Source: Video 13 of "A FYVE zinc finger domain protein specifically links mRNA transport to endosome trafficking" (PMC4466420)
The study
The authors work with hyphae of the corn smut fungus Ustilago maydis and ask how messenger RNAs and their binding proteins are connected to endosomes. They examine Upa1, a protein with a predicted lipid-binding FYVE domain, using protein interaction tests, mutants and live imaging.

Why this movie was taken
It is one of the two-colour recordings comparing Upa1 with a marker. The strain (AB33upa1-Gfp/rrm4-Rfp) carries Upa1 fused to green fluorescent protein and Rrm4 fused to red fluorescent protein; no deletion or drug is stated. Rrm4 is an RNA-binding protein that earlier work placed on Rab5a-positive endosomes. Upper strip: Upa1-Gfp; lower strip: Rrm4-Rfp, same hypha, both colours detected simultaneously on a split view with rapidly alternating lasers. Grey levels are inverted, so fluorescence is dark. 100 frames, 70 ms alternating exposure; printed clock in seconds, 00.000 to 06.930. Scale bar 10 µm. Which end is the hyphal tip is not labelled.

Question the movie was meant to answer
How do the distribution and behaviour over time of the Upa1 signal compare with those of the Rrm4 signal in the same hypha?

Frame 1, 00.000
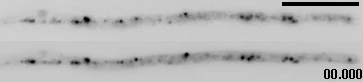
In this hypha, Upa1 and Rrm4 are both concentrated in discrete spots along the cell, probably endosomes carrying both proteins, over a weaker diffuse signal that is likely cytosolic or out-of-focus protein. A hypha of *U. maydis* grows at its tip and depends on long-distance transport. In earlier work, kinesin-3 and dynein shuttled Rab5a-positive endosomes in both directions along microtubules, and Rrm4 rode on them with its bound mRNAs. A FYVE domain typically binds PI3P, a lipid of early endosome membranes, so Upa1 could sit on the membrane itself and help connect Rrm4 to it. The movie asks whether the two proteins share the same carriers and stay together as these move.

Most prominent Upa1 spots have an Rrm4 counterpart at the same place along the hypha, including the isolated spot near mid-length and the clusters on either side of it. The match is not uniform in strength: that isolated spot is relatively stronger for Rrm4, so carriers may hold different proportions of the two proteins, though focus and detection could also contribute. Clusters may be several endosomes close together. One frame cannot separate moving from stationary carriers, and shared position at this resolution does not prove binding; shared motion would be stronger evidence of a common carrier.

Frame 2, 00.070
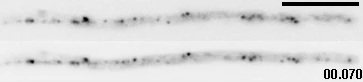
Within a single 70 ms step, some carriers already seem to move, with Upa1 and Rrm4 shifting together. The isolated mid-length spot advances by roughly a quarter of a micrometre toward the nearer of the two clusters on the scale-bar side, and does so in both channels. The large spot in the opposite half of the hypha, and a smaller one between it and mid-length, make slightly shorter shifts the other way, again in both channels. Opposed movements cannot come from drift of the whole cell, and shifts of this size fit microtubule motors, probably kinesin-3 and dynein, better than diffusion. One step is still too short to establish sustained runs or speeds.

A fainter Upa1 spot now trails the mid-length carrier, with only a weak, smeared Rrm4 signal at the same place. One frame cannot tell whether this is a second endosome with little Rrm4 or two faint carriers overlapping. The paler background is a display change affecting the whole field, not protein loss.

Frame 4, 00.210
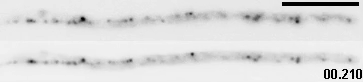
Several carriers keep travelling in the direction they had already taken, with Upa1 and Rrm4 still together, so the earlier shifts now look like the start of directed runs. The mid-length carrier moves about 0.4-0.5 µm further toward the scale-bar side. The large carrier in the opposite half and the smaller one between them go about 0.35 and 0.5 µm the other way. By the printed clock that is roughly 2.5-4 µm/s, plausible for microtubule motors but fast: single-colour recordings of Upa1 and Rrm4 in the same study give about 2 µm/s, so the clock may understate the time between two-colour frames. Carriers near both ends of the visible hypha barely move, so the cell as a whole is not drifting.

The leading carrier of the nearer scale-bar-side cluster also moves toward that side in both channels. In the farther cluster, spots draw together until they overlap; they may be passing on neighbouring tracks, and fusion cannot be inferred. The faint Upa1 spot follows the mid-length carrier, while the weak Rrm4 that lay beside it moves off the other way with another faint Upa1 spot, leaving the follower without a clear Rrm4 partner. Shared runs strengthen the case for common carriers, but do not show whether Upa1 holds Rrm4 there.

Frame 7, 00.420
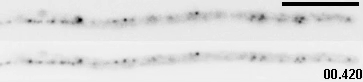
Endosomes keep running in both directions while carrying Upa1 and Rrm4 together. The mid-length carrier covers another 0.7-0.8 µm toward the scale-bar side, about 3-4 µm/s, but its last step is much shorter, so it may be slowing or pausing. The smaller carrier between it and the large one travels a similar distance the other way at a steadier pace. The large carrier is slower, near 2 µm/s.

Another carrier, positive for both proteins, now runs toward the smaller one, and the gap between them halves. Oppositely directed motors are therefore working in the same stretch of hypha, whether on one track or neighbouring ones. In the farther scale-bar-side cluster, spots that had overlapped become distinguishable again, which argues against their having fused. Spots near both ends stay almost still, though beyond the still spot opposite the scale-bar side, a faint double-labelled carrier moves outward by nearly 1 µm.

Slightly offset positions of the two proteins on moving carriers could reflect the alternating exposures.

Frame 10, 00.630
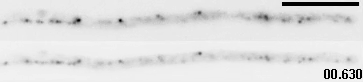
Individual endosomes are now changing pace independently while Upa1 and Rrm4 stay together, so transport is regulated carrier by carrier, probably by local motor activity or obstacles. The mid-length carrier adds only about 0.3-0.4 µm and almost stops in the last step, and the large carrier slows too. Meanwhile, the smaller one keeps running near 3 µm/s. Beyond the large carrier, the previously still spot begins moving outward in both channels.

In the farther scale-bar-side cluster, one double-labelled carrier leaves at roughly 4 µm/s while a neighbour stays put, perhaps poorly engaged with its motors or tethered.

Oppositely moving endosomes meet at several places. Near the end opposite the scale bar, two converge into one spot. The oncoming carrier also reaches the smaller one, but their paths cannot be followed separately afterward. There Upa1 strengthens, as overlap of two carriers would produce. Rrm4 weakens by about a sixth, but it dims by the same fraction along the whole hypha, which fits bleaching; neither fusion nor Rrm4 release can be inferred.

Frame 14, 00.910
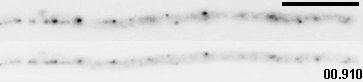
Oppositely moving endosomes now appear to pass each other, and each keeps its own Upa1 and Rrm4. The smaller carrier emerges from its encounter still running at about 3 µm/s with both proteins, while a fainter spot with weak Rrm4 separates behind it and moves the other way. Its Upa1 falls back as they part, so the earlier increase was probably overlap. The converged pair near the end opposite the scale bar also separates, again arguing against fusion.

The mid-length carrier resumes in its original direction, reaching roughly 3 µm/s with both proteins, so its near-stop was a pause, not a reversal. The large carrier is now still. Between mid-length and the smaller carrier, two spots approach each other along opposite sides of the hypha, probably on separate microtubules.

In the farther scale-bar-side cluster, the still Upa1 spot lacks a consistently aligned Rrm4 partner; nearby Rrm4 seems to shift away, perhaps on another endosome. Co-transport is common, but protein proportions differ between carriers.

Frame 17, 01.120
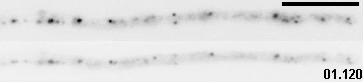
Some resting endosomes are re-engaging with motors while others keep running, so standing still here looks like a pause rather than a permanent anchor. The still Upa1 spot in the farther scale-bar-side cluster now moves toward mid-length, accelerating over about 0.5 µm, so tethering was at most temporary. It still lacks a clear Rrm4 partner; the nearby Rrm4 instead travels ahead of it with a fainter Upa1 spot, supporting two carriers with different protein proportions.

In the nearer cluster, a compact double-labelled carrier pulls clear, while the mid-length carrier continues at about 3.4 µm/s. Its Upa1 dims more than its Rrm4, more likely from loss of overlap or focus than detachment. The smaller carrier slows to about 2 µm/s, and the large one stays still.

Rrm4 sits slightly ahead of Upa1 in both travel directions, relative to its offset on the still carrier. That reversal fits alternating exposure of one moving endosome, so the offset need not mean separate carriers.

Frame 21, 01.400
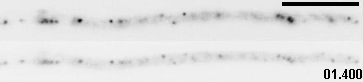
Endosomes keep running both ways, now with clearer pauses and encounters. The smaller carrier opposite the scale-bar side stops, then moves back about 0.2 µm in both channels, perhaps the start of a reversal, since a dynein-kinesin handover could do this. The mid-length carrier continues at nearly 4 µm/s with both proteins.

The two spots seen on opposite sides of the hypha now separate along its length: one runs about 1.3 µm toward the scale bar while the other barely moves, supporting different tracks. The runner is rich in Upa1 but weak in Rrm4. A carrier following it at similar speed has relatively stronger Rrm4, so fast transport does not require a fixed protein ratio.

In the farther cluster, the formerly still Upa1 spot meets oncoming endosomes. Upa1 briefly concentrates there, then resolves into two lobes, fitting overlap better than fusion. Rrm4 also appears there, more weakly, so the two proteins mostly share carriers in varying proportions.

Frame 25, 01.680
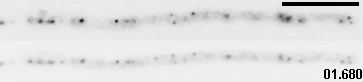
A carrier can switch direction without shedding either protein: the smaller carrier's earlier backward step was the start of a real reversal. It now runs about 0.7 µm toward the scale-bar side, speeding up to 2.5-3 µm/s with Upa1 and Rrm4 together. The opposite motor has perhaps taken over, or the endosome has hopped to an antiparallel microtubule, both known routes in this fungus (PMC4148197). The long-resting large carrier also creeps about 0.3 µm that way in both channels, against its original direction.

The Upa1-rich runner and its follower continue at 4-4.5 µm/s, and the follower draws alongside the still spot on the opposite side of the hypha without displacing it, further supporting separate tracks. Where Upa1 had formed two lobes, a double-labelled carrier leaves toward the scale-bar end at about 3.5 µm/s; the rest overlap too much to trace.

Near that end, one carrier arrives at about 4 µm/s. Another, about 1 µm beyond a motionless neighbour, turns round and runs back inward, as expected where tracks end. All three carry both proteins, so co-labelling does not depend on movement or direction.

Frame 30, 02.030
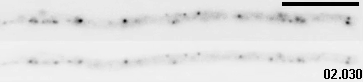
The endosomes keep switching independently between running, pausing and reversing, with Upa1 and Rrm4 switching together. The reversed smaller carrier sustains its run, covering 1.1 µm toward the scale-bar side at about 3 µm/s. The large carrier abandons its creep and moves roughly 0.3 µm back; it may have switched motors, or it may contain separate endosomes that shift against each other.

The Upa1-rich runner slows from about 4 µm/s to a near stop. Its follower keeps going at nearly 5 µm/s past the still spot, which is not dragged along, further support for separate tracks or depths. On the still spot's own side, a faint carrier comes in from the scale-bar side and reaches it.

The farther scale-bar-side cluster loosens: one carrier runs outward toward a stalled neighbour, while another, relatively rich in Rrm4 but faint for Upa1, leaves toward mid-length at 3-4 µm/s. Near the scale-bar end, two oncoming carriers converge and halt as one stronger Upa1 spot. They have not separated yet, but overlap alone could explain this, so fusion remains unproven.

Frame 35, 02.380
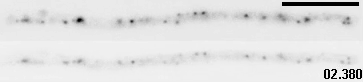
A resting endosome restarts as another passes it. The faint carrier that had come from the scale-bar side overlaps the "still spot" opposite the runners' track, and then two spots part. One heads away from the scale-bar end at roughly 4-5 µm/s, continuing the incomer's course and speed; the other, probably the rested endosome, starts toward the scale-bar end more slowly. Rrm4 is faint on both. Passing plus a restart explains this better than fission of one endosome, though the two could have exchanged roles while overlapped. Another double-labelled runner goes by alongside as they part, perhaps by coincidence. The halted pair near the scale-bar end also begins to separate, further weakening fusion.

Elsewhere, Upa1 and Rrm4 stay together. The reversed smaller carrier dips in pace, then recovers, averaging 2.6 µm/s. The Upa1-rich runner resumes near 2 µm/s while its follower, at about 4 µm/s, closes in. The large carrier rests as another approaches at 4 µm/s. The Rrm4-rich carrier continues toward mid-length with Upa1 now clearly visible, so its earlier weak Upa1 was probably partly focus or overlap.

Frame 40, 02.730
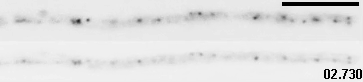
A large spot can hold several endosomes, as the "large carrier" opposite the scale-bar side now shows. A compact Upa1 spot with only weak Rrm4 leaves it toward the scale-bar side at about 2.5-3 µm/s, and the main body loses roughly a quarter of its Upa1 while shifting only about 0.15 µm the other way. The oncoming carrier arrives only after that spot has emerged, so it cannot have passed straight through. The halted pair near the scale-bar end also parts, one member moving about 1 µm inward with both proteins, so their meeting was not fusion.

The reversed smaller carrier runs at nearly 4 µm/s, then stops. Its Rrm4 leads Upa1 while moving but coincides with it once stopped, good evidence that the offset is an exposure delay on one endosome.

The Upa1-rich runner speeds up to about 3.5 µm/s as its follower slows. The Rrm4-rich carrier meets an oncoming one, whose unbroken track identifies it as the original mid-length carrier, still with both proteins; both signals strengthen, probably through overlap.

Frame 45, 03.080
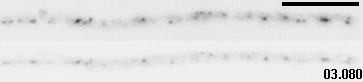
Groups of endosomes keep forming and dispersing, and Upa1 and Rrm4 still redistribute together because the carriers beneath them move independently. The Rrm4-rich carrier and the oncoming mid-length carrier part: the outbound carrier runs at about 3.5 µm/s while a fainter double-labelled spot continues toward mid-length. The earlier brightening was therefore overlap. Near the scale-bar end, the inward carrier at about 4 µm/s meets an elongated spot moving outward at nearly 3 µm/s, which shows two lobes, so at least three endosomes are probably involved. Upa1 sums into one dense spot while two Rrm4 positions stay partly distinguishable; overlap explains this without fusion.

The reversed smaller carrier leaves its pause in the same direction, both proteins creeping and then speeding up over about 0.4 µm, as if motors re-engaged. The Upa1 spot that left the large group slows to about 1 µm/s, and Rrm4 becomes clearer there, so its weak Rrm4 earlier need not mean the protein was absent. Farther outward, an elongated double-labelled cluster resolves into spots heading opposite ways.

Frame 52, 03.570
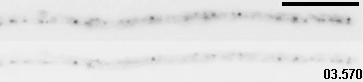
The dense Upa1 spot near the scale-bar end breaks up because it held several endosomes. One carrier pulls outward at roughly 4 µm/s and slows near the end of the hypha, a second follows at about 2.5 µm/s, and the remainder creeps inward by only about 0.4 µm. Some therefore run on after the encounter while others slow there. Faint Rrm4 spots accompany the dispersing Upa1, so the group's loss of intensity need not mean either protein left its membranes.

Just inward, two Rrm4-bearing carriers run toward the scale-bar end at about 3-3.5 µm/s; the one nearer mid-length is the original mid-length carrier, now some 12 µm from where it began. The reversed smaller carrier also keeps going, at a steady 2.4 µm/s with both proteins, so its restart became a sustained run. The large group loosens: its main body rests, then edges about 0.25 µm away from the scale-bar side as one compact double-labelled spot, while neighbouring endosomes scatter.

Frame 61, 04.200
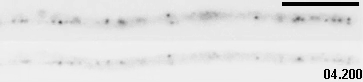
The large double-labelled spot, after its long rest and small back-and-forth moves, now begins a sustained run. It covers about 2 µm away from the scale-bar side at roughly 3 µm/s with Upa1 and Rrm4 together, so its resting state was reversible. Behind it, two spots from around the former group run the other way, at about 2.3 and 3.5 µm/s; the slower is richer in Upa1, and the faster has about the usual share of Rrm4.

The reversed smaller carrier continues toward the scale bar at nearly 3.5 µm/s, then slows as an Upa1-rich, Rrm4-poor endosome approaches along the opposite side of the hypha. They have not yet passed, but lie nearly 1 µm apart across the cell, implying separate tracks.

Farther along, another Upa1-rich carrier with faint Rrm4 runs at about 4 µm/s, as does the original mid-length carrier, whose Rrm4 is much stronger. For these two, speed does not visibly depend on Rrm4 load, in line with other work in which Upa1 endosomes shuttle normally without Rrm4 (PMC9249222). At the scale-bar end, a dense Upa1 spot forms briefly and redisperses, while the outermost one stays put.

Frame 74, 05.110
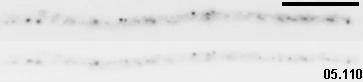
Oppositely directed endosomes now complete a pass without exchanging visible cargo. The reversed carrier slips past the Upa1-rich, Rrm4-poor endosome on the other side of the hypha and runs about 3.3 µm toward the scale-bar end at 3.5-4 µm/s, Rrm4 still with it. The other continues away, with a brief slowdown, so the separate-track reading holds.

The large carrier extends its run by 2.8 µm at a fairly steady 3 µm/s, both proteins aboard. It closes on a double-labelled spot that has become more compact but hardly moves; they remain about 1.4 µm apart. From behind it, another carrier with both proteins runs about 3 µm the opposite way, so motors are engaged in both directions there.

The Upa1-rich spot released earlier by the large group moves nearly 2 µm toward the scale bar, then resolves into two. The brighter Upa1 part almost stops with hardly any Rrm4, while a fainter Upa1 spot carries the Rrm4 on ahead. Two endosomes had probably been travelling together, though one could have divided unequally. Nearer the scale-bar end, the mid-length carrier stops after its long run and rests with both proteins. The outermost endosome remains parked.

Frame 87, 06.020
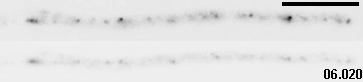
Endosomes now join and travel on together after meeting. Toward the scale-bar end, the mid-length carrier ends a rest of nearly a second by reversing with both proteins. It meets an outward, Upa1-rich carrier, and the two form one dense Upa1 spot, about as bright as their sum, which runs inward about 1.5 µm at 2.5-3 µm/s with Rrm4. No outward carrier of that brightness re-emerges, unlike earlier passes. The spot stretches into two lobes and tightens again, so two or more endosomes probably travel together, perhaps linked or on adjacent tracks; fusion is not shown.

At the opposite end, the large carrier's long run stops: it closes slightly on the resting spot, then both merge into an elongated double-labelled group.

Between mid-length and that group, the faster carrier that had left the former large group meets the oncoming Upa1-rich, Rrm4-poor endosome and runs on over 3 µm at about 3.5 µm/s. Its Upa1 then roughly doubles, and nothing clearly emerges the other way, so the Upa1-rich endosome may have turned back with it. Its Rrm4 leads by about 0.2 µm, well under one frame's travel, as alternating exposures predict. The parked Upa1-rich spot stays while its neighbour runs off.

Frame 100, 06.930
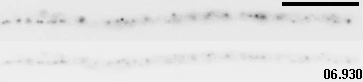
Endosome groups at both ends now come apart, with Upa1 and Rrm4 dispersing together. The dense spot near the scale-bar end runs about 3.4 µm further inward at nearly 4 µm/s, fading and broadening into at least two Rrm4-bearing members that keep the same direction, then slows behind a paused carrier. That supports several endosomes travelling together rather than fusion. Early on, small faint spots slip out toward the scale-bar end, probably including a carrier that had approached from mid-length and passed through.

At the opposite end, the elongated group splits. One carrier leaves outward at roughly 3 µm/s and another starts more slowly, while others spread inward; a further carrier enters from the outer edge of view. Nearly every Upa1 spot there has an Rrm4 counterpart. The prominent Upa1-rich, Rrm4-poor carrier and the outermost endosome stay parked.

Over this recording, the proteins shared most carriers through runs, pauses and reversals, in varying proportions. That supports Upa1 residing on Rrm4-bearing endosomes; without a mutant, it cannot show that Upa1 recruits Rrm4.

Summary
The hypha moves endosomes both ways along its length, and Upa1 and Rrm4 travel on most of them. In other work, kinesin-3 and dynein drive such carriers along microtubules (PMC4148197); motors and tracks were not imaged here. Runs were about 2-5 µm/s by the printed clock. Single-colour recordings in this study give about 2 µm/s, so if each printed step is one exposure rather than a two-colour pair, true speeds are about half. Both proteins began in shared spots (00.000), and opposed runs were clear by 00.210-00.630. Each endosome changed pace independently. The mid-length carrier paused (00.630-00.910), ran some 15 µm toward the scale-bar end, rested (about 04.5-05.2), then reversed. A smaller carrier reversed at about 01.3 and then travelled about 15 µm with both proteins. Near the scale-bar end, another turned back (01.400-01.680). Opposed carriers usually passed on separate tracks. The large spot released one endosome (02.730), rested, ran several micrometres outward (about 03.5-05.1), and joined another group that later dispersed. Fusion was never shown. Rrm4 fell to about a fifth and Upa1 to about half, in spots and cytoplasm alike, which fits bleaching.

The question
Upa1 and Rrm4 have largely the same distribution and move together through runs, pauses and reversals. The movie answers this clearly for the prominent carriers and partly for faint or crowded ones. Matching spots at 00.000 and 00.630 show shared position; the smaller carrier's reversal and run (01.400 onward) and the large carrier's run (04.200-05.110) show shared motion. Rrm4 led Upa1 in both directions by roughly half a frame's travel but realigned on stopping (02.730). That fits alternating exposures and argues that the Rrm4 signal is not Upa1-Gfp bleed-through. Some spots were Upa1-rich with little Rrm4, although late ones are harder to judge because Rrm4 had dimmed. Co-movement does not prove binding or show that Upa1 recruits Rrm4; later work reports that Rrm4 binds Upa1 directly (PMC9249222).

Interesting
First, the Upa1-to-Rrm4 ratio differed between carriers (01.400), and a strong and a weak Rrm4 carrier ran equally fast (04.200). One Upa1-rich spot parked with almost no Rrm4 while an Rrm4-bearing partner moved on (about 04.9-05.1). Endosomes may differ in maturity or mRNA load. Moderate confidence, since focus, overlap and bleaching interfere. Swapping the fluorophores, correcting for bleaching and tagging mRNA would test it.

Second, some encounters ended in joint travel rather than passing: an outward carrier met the reversing mid-length carrier and a bright group then moved inward, stretching and tightening (about 05.4-06.9). Endosomes may briefly link or share a track. I am confident that this was a group, but not that its members were linked. Photoactivating single endosomes, with faster high-resolution imaging and labelled microtubules, could separate linkage from overlap.

Third, carriers reversed both mid-hypha and near one end while keeping both proteins. In this fungus, turning is attributed to hopping between antiparallel microtubules or to dynein binding a kinesin-3-driven endosome (PMC4148197); either could act here. The reversals are fairly certain; the mechanism is a guess. Imaging tagged kinesin-3 and dynein with Upa1, and using conditional motor mutants, would test it.

